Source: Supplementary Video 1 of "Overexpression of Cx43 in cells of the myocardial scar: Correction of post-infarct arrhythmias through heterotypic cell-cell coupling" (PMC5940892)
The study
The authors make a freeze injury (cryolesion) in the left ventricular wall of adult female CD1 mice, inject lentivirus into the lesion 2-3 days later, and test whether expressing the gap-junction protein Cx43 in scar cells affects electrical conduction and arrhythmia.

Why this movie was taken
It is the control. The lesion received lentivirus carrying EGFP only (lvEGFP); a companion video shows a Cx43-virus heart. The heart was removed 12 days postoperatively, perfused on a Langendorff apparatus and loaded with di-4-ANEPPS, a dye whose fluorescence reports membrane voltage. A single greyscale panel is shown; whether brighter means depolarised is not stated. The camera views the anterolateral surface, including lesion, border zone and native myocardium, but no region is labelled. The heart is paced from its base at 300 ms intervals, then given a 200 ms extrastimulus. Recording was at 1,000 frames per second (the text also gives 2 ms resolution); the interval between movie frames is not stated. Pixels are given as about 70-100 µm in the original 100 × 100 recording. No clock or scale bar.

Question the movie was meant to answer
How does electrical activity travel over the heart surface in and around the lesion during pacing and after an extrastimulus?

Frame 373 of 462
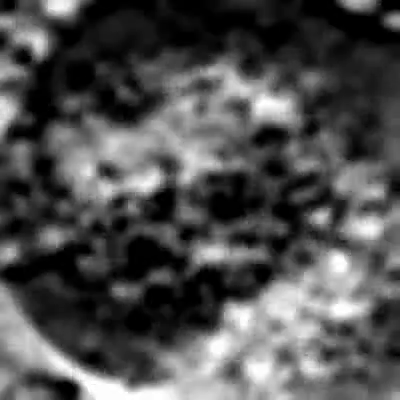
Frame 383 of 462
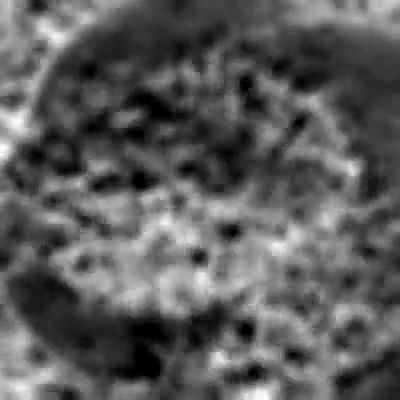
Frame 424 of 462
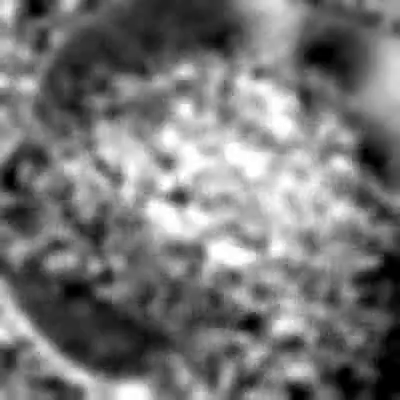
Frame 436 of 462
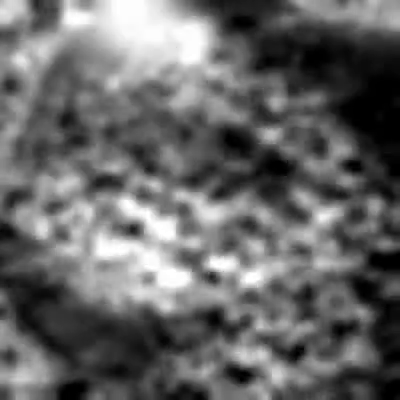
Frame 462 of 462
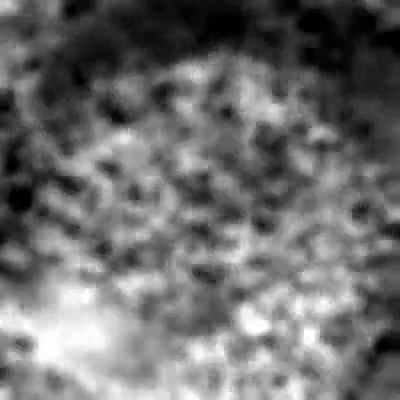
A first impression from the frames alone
A 200 ms extrastimulus, long for a mouse, still slows conduction, and only at certain sites. Seen: the right-hand margin fires on time (about 413), the upper-right muscle peaks about 100 frames after beat 3, yet the front is about 5 frames late at the upper-left muscle and about 9 to 10 late by the left margin and lower-left muscle (about 456). In the three paced beats these times agree within one or two frames. Known: mouse ventricular action potentials and refractory periods are normally well under 200 ms, and mouse sinus cycles can be shorter than that, so healthy muscle should be recovered. Inference: incomplete recovery of ordinary muscle is a weak explanation. Tissue bordering the lesion may have excitability that recovers late after repolarisation, or marginal coupling exposed by a modest rise in rate. The delay builds in two steps (rim entry, left margin) rather than evenly, which suggests local weak links. Only one early beat is shown.

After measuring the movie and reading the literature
Early beat stalls at two spots beside scar
In one freeze-injured mouse heart, one early extra beat starts on time but loses about four to five movie frames at each of two places on its way around the scar; a second heart also lags locally, though not in the same two-step form, and the cause was not tested.

First, what could not be tested. Each movie holds one early beat, and there is no uninjured heart, interval scan, temperature record or staining of these sites. The cause of the delay is therefore inferred, not shown.

What is seen is clear. The control heart is paced three times, 150 frames apart, then given one early beat after 100 frames. Every beat begins at the right, follows the native muscle along the upper rim and left margin, and ends at the lower left. The early beat is on time at the right (median -0.7 frames), then late by 4.6 on the upper rim, 10.2 on the left margin and 10.9 at the lower left. It is later than all three paced beats at 353 of 363 sites in those last three areas. Nearly all the delay arises in two segments, under three timing rules and three smoothing scales.

Several results narrow this. The first slow site is already slow and varies by up to about 5 frames in paced beats. The second lies on the heart's silhouette with a weak signal, so a hidden route is possible. Lower-left speed also falls a little. The Cx43 heart lags locally too, at 576 of 1618 sites, but in a graded way centred on the lesion, without the two-step rim pattern.

I favour ordinary early-beat slowing at stretches of rim that conduct with little reserve (about 60%). The reader argues that 200 ms is too long for ordinary muscle to be unrecovered. For healthy mouse hearts that is fair (refractory period about 42 ms). In this paper, though, native traces take roughly half the cycle to settle and the early beat comes at 0.67 (by eye), and the Cx43 heart's early signal is reduced almost everywhere. My own check weakens this argument: signal loss does not track delay in either heart, and rim signals in the control heart are nearly full, although often clipped. Late-recovering border tissue is thus not excluded. The time base is also unsettled: captions imply 2 ms per frame, while Fig. 4b resembles early-beat frames at 1 ms each.

The paper reports border delays and spiral waves after the extrastimulus, not this comparison. The nearest paper opened, PMC4886689, already shows an early beat slowing in one pathway and blocking in another beside a mouse freeze scar. What remains new is a two-step delay in one beat of one heart: a real observation of a known kind.

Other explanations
1. Border tissue with excitability recovering late after repolarisation, the reader's idea: about 18%. For: localised steps, nearly full rim amplitude in the control heart, and 200 ms is long for healthy mouse muscle. Against: recovery was not measured; step 1 is abnormal before any early beat; published traces are long.
2. Changed route: block at the visible left edge, then arrival from the hidden side or through scar: about 17%, and it may make step 2 alone. For: low amplitude and few active native-muscle frames near 445-448. Against: order and near-usual timing beyond the step.
3. Noise or timing artefact: about 5%. For: paced beats vary by >2 frames at many sites, clipping is common. Against: the steps survive every estimator, 353 of 363 rim, margin and lower-left sites are later than all paced beats.
Cross-cutting doubts. Cool, dyed or depressed preparation: no temperature in the passages read; no spontaneous beat seen between paced beats; upper-rim speed only 0.12-0.18 m/s at 2 ms per frame. Time base: the 300 ms caption makes a frame 2 ms, and Supplementary Fig. 5b pacing near 300 ms agrees, but Fig. 4b panels labelled 8 ms apart resemble Cx43 early-beat frames 8 apart. Fig. 4a fits neither scale evenly. If a frame is 1 ms, the early interval is 100 ms. Unresolved.

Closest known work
PMC4886689 (opened), nearest: cryoinjured mouse hearts, di-4-ANEPPS mapping, S1-S2 (100 then 70 ms); the S2 beat slows in one muscle pathway beside the scar and blocks in another. Same injury, method and pathway-specific slowing. Differs: 30 days, transmural cuts, shorter intervals, slowing used as a tool (4 hearts). Left as new: only that one early beat at a nominal 200 ms loses time in two discrete steps at 12 days, in one heart.
PMC5689613 (opened): uninjured mouse hearts; APD90 about 42 ms, VERP about 42 ms, early-beat latency doubles from 12 to 25 ms just before refractoriness. Supports the reader that 200 ms is long.
PMC11681573 (opened): pig infarcts; extrastimuli expose local activation dispersion at isthmus sites.
PMC4533242 (opened): dog infarct border; premature stimuli slow or block where thickness changes.
PMC7885972 (not opened): decrementing evoked potentials, clinical.

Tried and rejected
Repeated frames: none. Timing-rule or smoothing dependence: steps persist. Late stimulus: rejected, right side on time or slightly early. Even slowing over the control heart: rejected for the upper rim (14.0 to 13.7 px/frame), but lower left slows from 22 to 19. Lag special to the control virus: rejected for local lag, not for the two-step form. Reduced amplitude as a marker of the delayed sites: came out against me (r near 0), so that argument is withdrawn. Unclipped control sites are too few on the rim (4, 4 and 10) to settle amplitude there. Frame interval from Fig. 4: inconclusive; from the noise spectrum: inconclusive. A ring plot failed after its numbers printed; a pre-beat level for control beat 1 failed.

